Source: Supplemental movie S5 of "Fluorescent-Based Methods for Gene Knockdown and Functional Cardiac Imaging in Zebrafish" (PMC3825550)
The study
The authors inject zebrafish eggs at the 1–4-cell stage with a morpholino (MO) against cardiac troponin T (tnnt2a), mixed with a control MO carrying the red fluorophore lissamine (Lis-MO). The lissamine fluorescence intensity (FI) of each living embryo is used to estimate how much MO it received, and its heart is then examined.

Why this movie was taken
It belongs to a set comparing embryos given control MO with embryos given tnnt2a-MO1, at low, intermediate or high FI. This embryo received 20 µM tnnt2a-MO1, which targets splicing of tnnt2a exon 3, and had intermediate FI. It is from the poorly pigmented nacre line and is filmed at 60 h post-fertilization. Single panel, bright field, inverted microscope focused on the pericardial area; no fluorescent marker is shown. The file has 117 frames; no clock or scale bar is visible, and the frame interval of this movie is not stated.

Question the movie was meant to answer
What do the shape and the movement of the heart look like in an embryo with an intermediate dose of this MO?

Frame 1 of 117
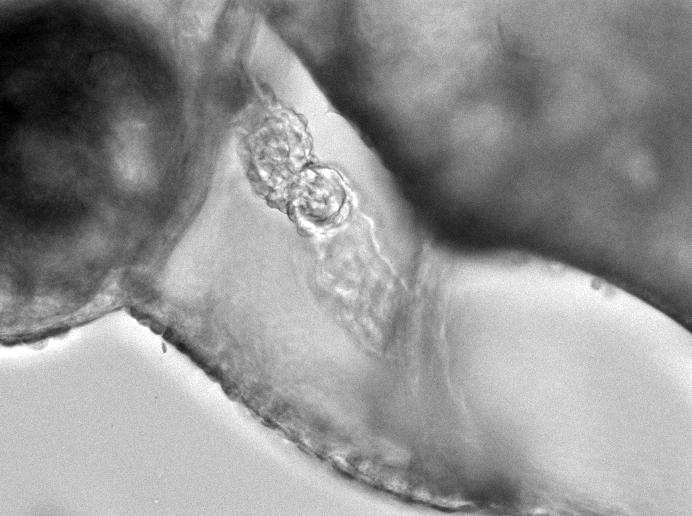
The heart of this zebrafish embryo hangs in a swollen, fluid-filled pericardial cavity between the eye and the yolk. Blood normally enters the thin-walled atrium from the venous pole over the yolk, crosses the atrioventricular canal and is ejected by the ventricle toward the head. In each cardiomyocyte, cardiac troponin T anchors the troponin complex to tropomyosin, so that calcium can switch on actin–myosin contraction. In tnnt2a (silent heart) mutants, troponin T loss disrupts sarcomeres and stops the beat. The splice-blocking morpholino should lower the supply of normal tnnt2a transcript, and the intermediate dose tests whether enough remains for some contraction.

At 60 h a normal heart has looped, bringing the ventricle beside the atrium. Here the chambers lie nearly end to end: a compact, knobbly ventricle near the head, a rounded, ring-like segment at the junction, probably the atrioventricular canal or adjoining ventricle seen partly end-on, and a thin, faint atrium stretched toward the yolk. This suggests poor looping and a string-like heart. The wide clear space around it indicates pericardial oedema, commonly seen when circulation is weak, although oedema can itself stretch the heart. One frame cannot show whether either chamber beats.

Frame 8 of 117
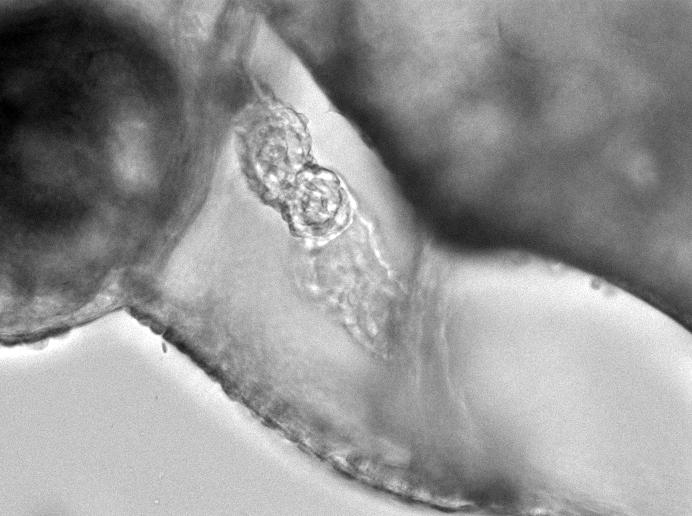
The heart is not completely silent: its atrium begins to move, so at least some cardiomyocytes probably still generate force despite the tnnt2a knockdown. Over the first five frames the heart changes little. From about frame 6 the atrium shifts away from the yolk. In its middle part the far wall moves out about three times as far as the yolk-facing wall moves in, and its folds rearrange, while the junctional ring is drawn the same way. The eye, yolk and pericardial wall stay put, so the motion belongs to the heart rather than to a drifting embryo.

The ventricle shows only a slight displacement and no clear shortening, so it may simply be pulled by its neighbours. The atrium's edges move together more than they close in, so I cannot yet tell contraction from filling or twisting. A repeat of the motion would identify it as a beat. Residual normal transcript, leaving enough troponin T for partial sarcomere function, is the likely explanation. No clear stream of blood cells crosses the junction.

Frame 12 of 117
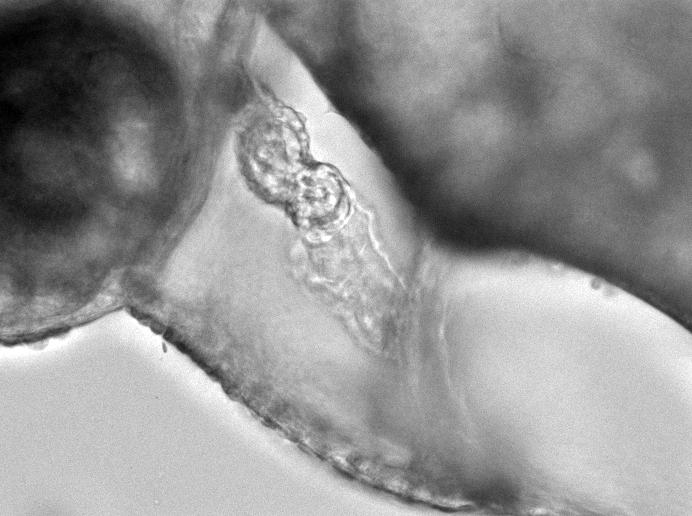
The beat moves on from atrium to junction: the atrium springs back while the junctional ring, and perhaps the ventricle, tightens, which looks like the second half of a weak beat. Motion slows around frames 9 and 10 without stopping. Then, mostly at frame 11, the atrium's yolk-facing wall moves outward, straightens and lengthens. In mid-atrium the opposite wall falls back toward it, although a bulge persists beside the junction. Both walls thus return the way they came, which suggests recoil rather than filling and makes the earlier shift more likely to have been atrial contraction than passive swaying.

At the same time, about four frames after the atrium moved fastest, the ring shifts slightly toward the ventricle and its inner outline becomes smaller and less round. The ventricle's edge smooths and its internal texture rearranges, but its width stays within about 3%. Its cardiomyocytes are therefore probably shortening only slightly, although tilting of the ring through focus could exaggerate the effect. The order, atrium before junction and ventricle, fits excitation spreading from the venous pole, as in normal zebrafish hearts. Conduction may thus persist while reduced troponin T limits force. No blood cells visibly cross the junction, and a second cycle is still needed to establish rhythm.

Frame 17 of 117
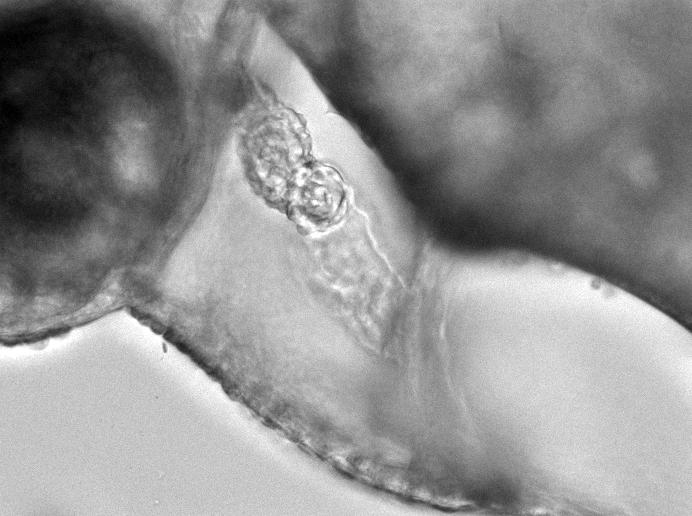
The heart starts to relax after a single weak beat, and the ventricle is still letting go when the ring has already rounded out. The junctional ring's inner outline opens into nested folds, probably endocardium, mostly over the first two or three frames. The ventricle's eye-facing edge, pushed toward the eye and smoothed during tightening, moves back more slowly, and the ventricle's motion increases again in the last two frames. This recovery is slower than the abrupt atrial shift before it, which suggests elastic recoil as cardiomyocyte calcium falls and the remaining thin filaments switch off, with the ventricle trailing the junction.

The atrium's small bulge beside the ring, on the side away from the yolk, fades gradually, and its yolk-facing wall lies straight and sharp. That bulge may have been fluid displaced as the junction tightened, or a fold that is leaving focus. No blood cells are seen entering or crossing the junction, so these are shape changes without evident filling. The chambers remain in line, and rhythm still depends on a second beat.

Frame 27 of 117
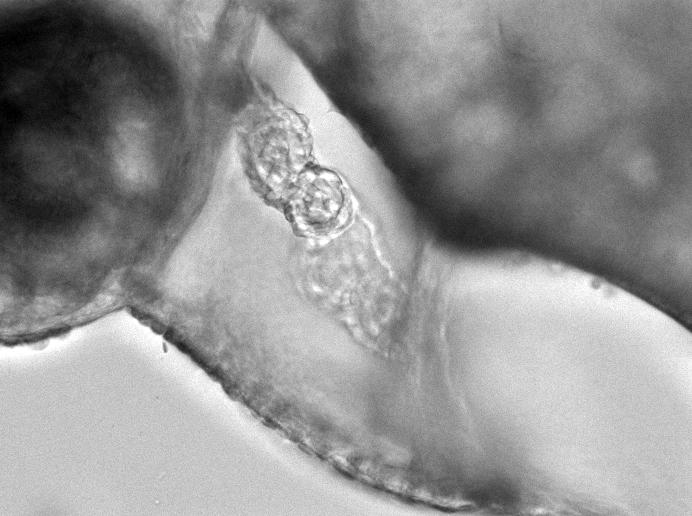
The atrium begins a second beat, which makes a slow, recurring rhythm likely. The heart first finishes relaxing: around frames 18 to 21 the junctional ring broadens toward the atrium and a second outer contour appears on its atrial side, following the motion of the ventricle by about two frames. Late release of ventricular tension, letting the ring slide back against the atrial wall, would explain this, though slight tilting through focus is possible. The walls are then nearly still from about frame 22 to 24.

From frame 25 the atrium moves again, fastest at frame 27. Its folds rearrange, its sharp yolk-facing wall shortens and bends inward, and its opposite side bulges beside the junction. The same movement began about 19 frames ago, so pacemaker cells at the venous pole are probably still firing, although with no known frame interval this cannot become a heart rate. The ring is tugged along with the atrium but has not yet tightened, and the ventricle moves little, as expected if both are activated later. The bulge precedes tightening, so atrial contraction probably starts it. No blood cells visibly cross, so residual troponin T seems to support motion without evident pumping.

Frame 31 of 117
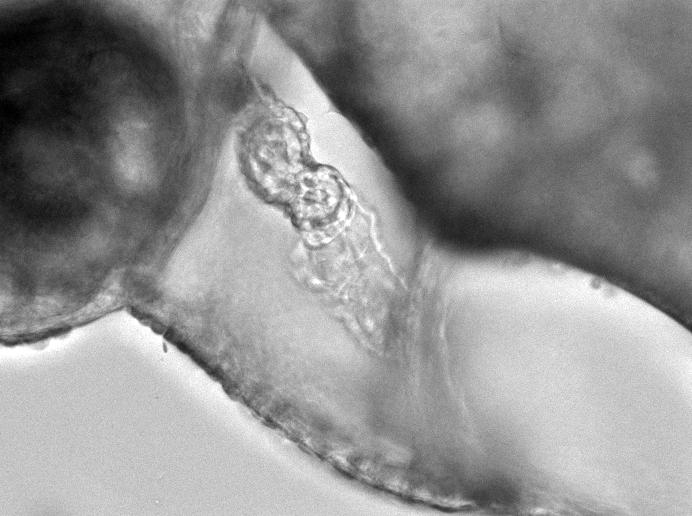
The second beat now passes from the atrium to the junction in the same order as the first, so conduction along this stretched heart is probably preserved although its force is weak. The atrium holds its contracted shape for about a frame and then recoils: its sharp yolk-facing wall straightens and lengthens over the next three frames, and its folds spread out. Meanwhile the junctional ring draws toward the ventricle, and its inner outline narrows from a circle to an irregular shape. This lags the atrial movement by about three or four frames, as in the first cycle, which fits slow conduction through the atrioventricular canal.

Because the ring tightens while the atrium is lengthening, the junctional or adjoining ventricular cardiomyocytes probably shorten actively and may help stretch the atrial wall, although tilting through focus could contribute. The ventricle's edge on the yolk side draws in only slightly. No blood cells visibly cross, so effective pumping remains unshown.

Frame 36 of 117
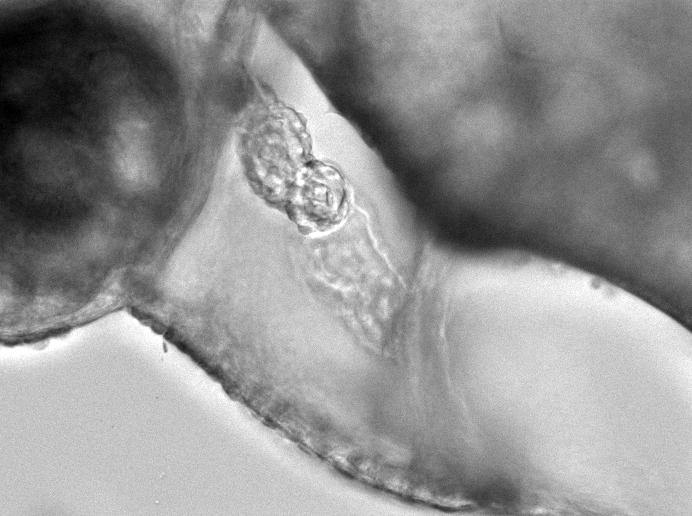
The heart relaxes from its second beat through almost the same steps as after the first, with the ventricle again trailing the junction. The junctional ring rounds out over about three frames, and its tightened inner outline opens again into nested folds. The ventricle's internal texture softens with little change in size. Its motion picks up again over the last two frames, so it has not yet come to rest. This repetition about 20 frames later supports a regular, weak beat rather than isolated twitches. The trailing recoil fits calcium falling last in the ventricular cardiomyocytes while stretched walls spring back.

As the ring rounds out, the separate contour on its atrial side merges into a single bright rim, and the neighbouring atrial bulge fades. The contour therefore follows the ring's position, as expected if the ring slides or tilts against the atrial wall. The atrium's yolk-facing wall stays extended. No blood cells visibly cross, so residual troponin T probably supports a cycle of wall motion, with pumping still unshown.

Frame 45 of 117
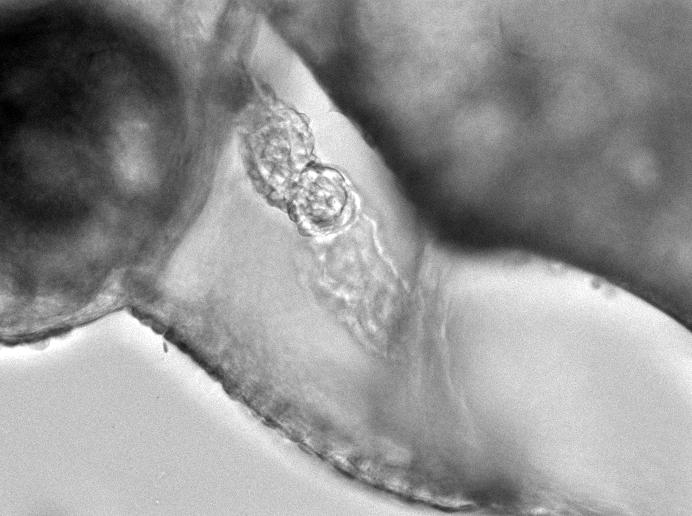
The heart completes its relaxation, rests briefly and then begins a third atrial contraction in the last frame. The ventricle moves first, most at about frame 37. The junctional ring follows about two frames later, widening toward the atrium as its nested folds merge into a more compact texture and the second contour separates again on its atrial side. This order favours late release of tension in ventricular cardiomyocytes, which lets the ring slide back, over a change in the ring alone, although tilting may contribute. The walls are nearly still only from about frame 42 to 44.

While the ring widens, the atrium's yolk-facing wall bends slightly where the ring meets it, which looks passive. The ventricle again shows little change in size. With no blood cells seen entering, the widening is not evidence of filling. At frame 45 the atrium's folds start to shift, about 20 frames after the last atrial onset, as expected from a steady pacemaker, although one frame needs confirmation.

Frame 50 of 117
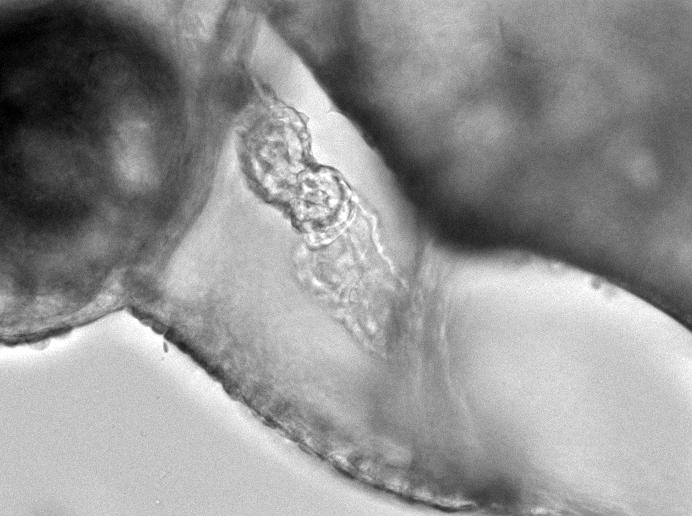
The third beat runs from atrium to junction, so this heart has a regular though feeble rhythm. The atrium is already moving at frame 46, and at frame 47 its folds rearrange fastest, its yolk-facing wall shortens and bends inward, and its opposite side bulges beside the junction. This comes about 20 frames after the same point of the previous beat. The ring is tugged along with the atrium at this stage.

Some three frames later, at about frame 50, the junctional ring draws toward the ventricle and its inner outline becomes smaller and irregular, repeating the atrioventricular delay. The atrium is still bent and bulging at this point, so the ring's tightening probably does not depend on atrial recoil, which supports active shortening there. As the ring withdraws, the second contour on its atrial side stays as a separate rim, consistent with the ring sliding against an atrial wall. The ventricle's yolk-side edge draws in slightly, but no blood cells visibly cross; the intermediate dose seems to spare regularity more than force.

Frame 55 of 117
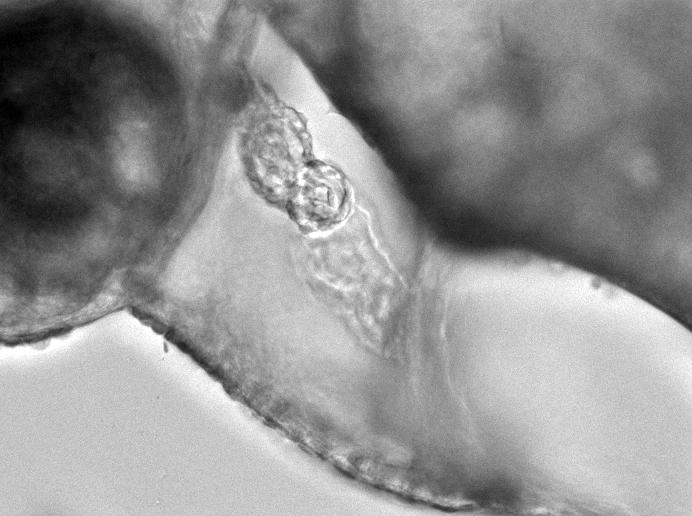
The heart begins to relax from its third beat in the order in which it contracted, atrium first and junction after, as expected if each region's cardiomyocytes clear their calcium in turn. The atrium's yolk-facing wall straightens and lengthens over the first two frames while the junctional ring is still tight. The ring then rounds out, mostly between frames 52 and 54, and its inner outline opens into nested folds. The motion slows but does not stop by frame 55, so tension is probably still falling, most likely in the ventricle.

As the ring expands, the separate contour on its atrial side again merges into one bright rim and the atrial bulge fades. This repeated link to the ring's position favours the ring moving against a fold of atrial wall. The ventricle's texture softens with little change in size. The heart reaches this state about 20 frames after the previous relaxation, so the rhythm is steady, yet no blood cells visibly cross.

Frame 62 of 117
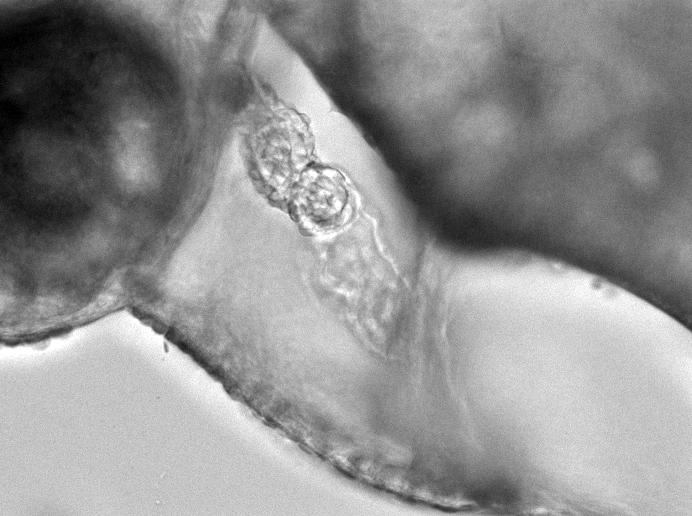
The heart completes its relaxation between the third and fourth beats, and the ventricle leads this late step. The ventricle moves most at about frame 57. About two frames later, between frames 58 and 60, the junctional ring widens toward the atrium, its nested folds become more compact, and the second contour separates again on its atrial side. Only then, from about frame 61, do the walls become nearly still. Because the ventricle moves before the ring, late relaxation of ventricular cardiomyocytes probably releases the ring; a wall fold slipping past it could add to the change but would not be expected to start in the ventricle.

The ventricle shifts slightly toward the yolk with the ring, without clear enlargement, while the atrium's yolk-facing wall bends near the junction and its opposite side draws in a little. The atrium therefore seems to be displaced passively rather than starting a beat. No blood cells visibly enter, so the pause brings no evident filling.

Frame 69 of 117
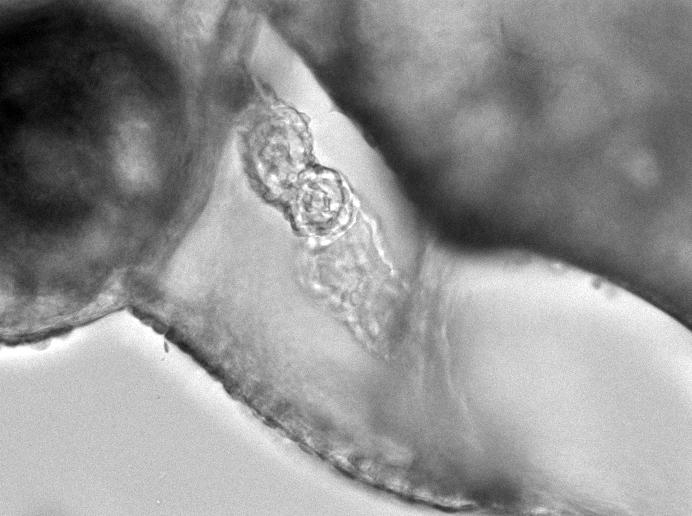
The pacemaker fires a fourth time, and the atrium contracts, tugging the junction with it. The heart rests almost motionless for the first three frames. At frame 66 the atrium begins to move, and over the next two frames its yolk-facing wall bends, the visible stretch of that wall shortens, its folds rearrange and the opposite side bulges beside the junction. The onset comes about 21 frames after the last one, so the rhythm stays regular.

The junctional ring jumps with the atrium, mostly at frame 68, away from the yolk and slightly toward the atrium, and its interior resolves into nested, angular folds. The ventricle's texture and edge shift with it. This happens with the atrial movement and before the ring draws toward the ventricle, so it is probably passive pull rather than activation of the junction. The bulge suggests that atrial contraction redistributes the wall, and perhaps fluid, rather than emptying the chamber. No blood cells visibly cross, so the knockdown appears to limit force while a regular rhythm continues.

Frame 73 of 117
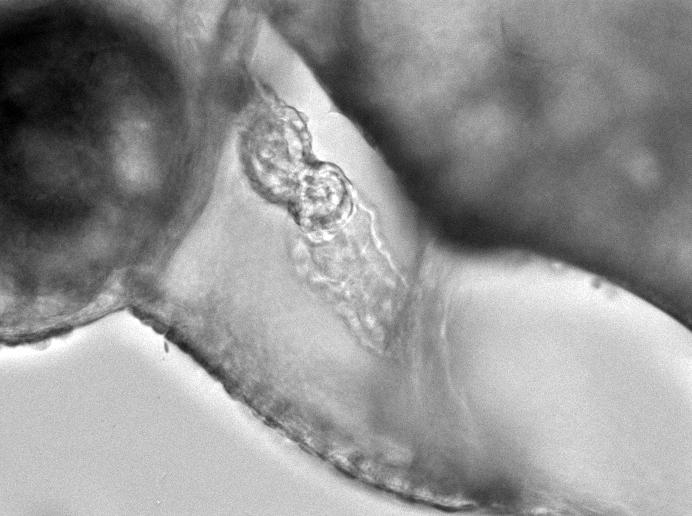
The fourth beat moves from the atrium into the junction, which tightens while the atrium recoils, as in the earlier cycles. The atrium is still bent and bulging at frame 70. Over the next two frames its yolk-facing wall straightens and lengthens and its folds spread out, while its opposite side keeps some of the bulge. The junctional ring changes most between frames 70 and 72, about four frames after the atrium moved fastest: its inner outline shrinks toward the ventricle and becomes irregular, leaving a crescent of wall behind on its atrial side. By frame 73 it is beginning to round again.

The ventricle's edge facing the eye becomes smoother and darker as the ring tightens, and its internal texture rearranges, so its cardiomyocytes may shorten a little rather than only being pulled. The chamber does not clearly shrink, however, and a change of focus could contribute. Residual troponin T therefore probably supports local wall tension, but no blood cells visibly cross.

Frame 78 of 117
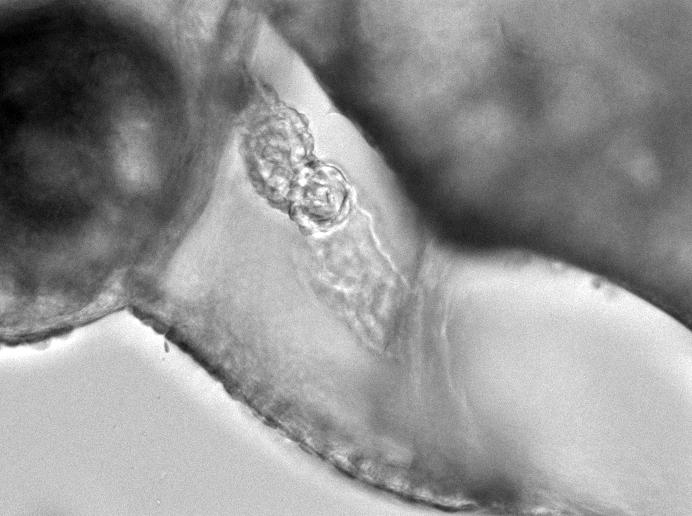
The heart relaxes from its fourth beat, and the ventricle appears to let go last. The junctional ring rounds out mostly over the first two frames and its inner outline opens again into nested, angular folds. The crescent of wall on its atrial side merges into one bright rim as the neighbouring atrial bulge fades, again linking that contour to the ring's position. The ventricle's eye-facing edge, smooth and dark during tightening, softens more gradually and is knobbly again by the last two frames.

This reversal strengthens the case that ventricular cardiomyocytes develop a little tension each beat and lose it as calcium falls, although tilting through focus could look similar and the chamber hardly changes size. Their trailing relaxation fits activation running from atrium to ventricle. The atrium stays extended and nearly still, so no new beat has begun. No blood cells visibly cross, so this recoil is not evidence of filling.

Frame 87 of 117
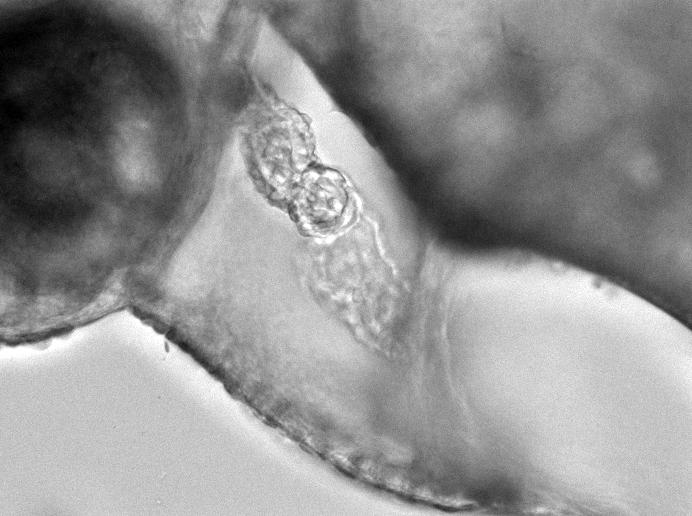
The pacemaker starts a fifth beat at the end of this pause, about 20 frames after the fourth, so the slow rhythm stays regular despite weak force. Between frames 85 and 87 the atrium's yolk-facing wall shortens and bends inward, its folds rearrange and its opposite side bulges slightly beside the junction. The junctional ring and ventricle barely respond yet, as expected if excitation has not passed, or is only now passing, the atrioventricular canal.

Earlier in the pause the heart repeated its late relaxation step: mostly between frames 79 and 83 the ring widened toward the atrium, its nested folds became more compact and a second contour separated on its atrial side. The walls then stayed nearly still before the atrium moved, so atrial contraction cannot be driving this step. Its recurrence at a similar point in the cycle suits late ventricular relaxation or a wall fold slipping as tension falls. No blood cells visibly enter, so filling remains unshown.

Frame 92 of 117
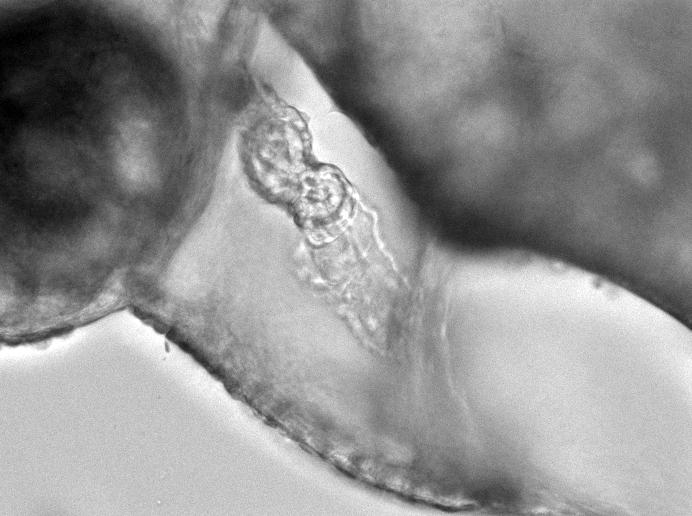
The fifth beat passes from atrium to junction, so atrioventricular coupling has held for every beat seen so far; tnnt2a morphants filmed for calcium in other work sometimes show atrioventricular block (PMC11118826). The atrium contracts fastest at frame 88 and pulls the junctional ring with it, away from the yolk, before the ring tightens. The atrium stays bent and bulging through about frame 89. Its yolk-facing wall then lengthens toward the venous pole over the next three frames. From about frame 90 the ring's interior resolves into angular folds, and by frame 92, four frames after the atrial peak, its inner outline has shrunk and moved toward the ventricle, leaving crescents of wall on its atrial side.

The two sides of the atrium do not recover together: the yolk-facing wall is already extended while the opposite side still bulges. The tightening junction probably helps pull the yolk-facing wall straight, although uneven relaxation or twisting of this thin chamber could do the same. The ventricle's yolk-side edge draws in slightly and its texture rearranges, consistent with weak shortening by cardiomyocytes short of troponin T, but passive pull or tilting remains possible. No blood cells visibly cross, so coordinated motion still yields no evident pumping.

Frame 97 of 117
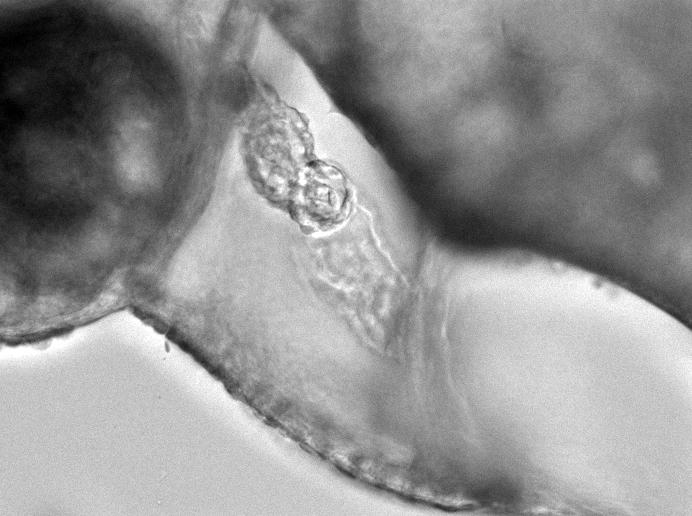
The heart relaxes from its fifth beat about 20 frames after the fourth, so weak force still comes with steady timing. The junctional ring rounds out mostly between frames 93 and 95. Its inner outline opens into angular folds, and the crescents of wall on its atrial side merge into one bright rim. The ventricle's smooth, dark eye-facing edge softens more slowly and becomes knobbly again toward the end, consistent with falling calcium releasing a little cardiomyocyte tension. The ventricle's motion is still increasing in the last two frames, so its relaxation is not complete.

The atrium's yolk-facing wall is already extended, while its opposite side loses its bulge only as the ring expands. Atrial contraction probably starts this bulge, since it appears before the ring tightens, but junctional tightening may then maintain it by pulling the wall or holding back fluid. No blood cells visibly cross, so the recoil shows no clear filling.

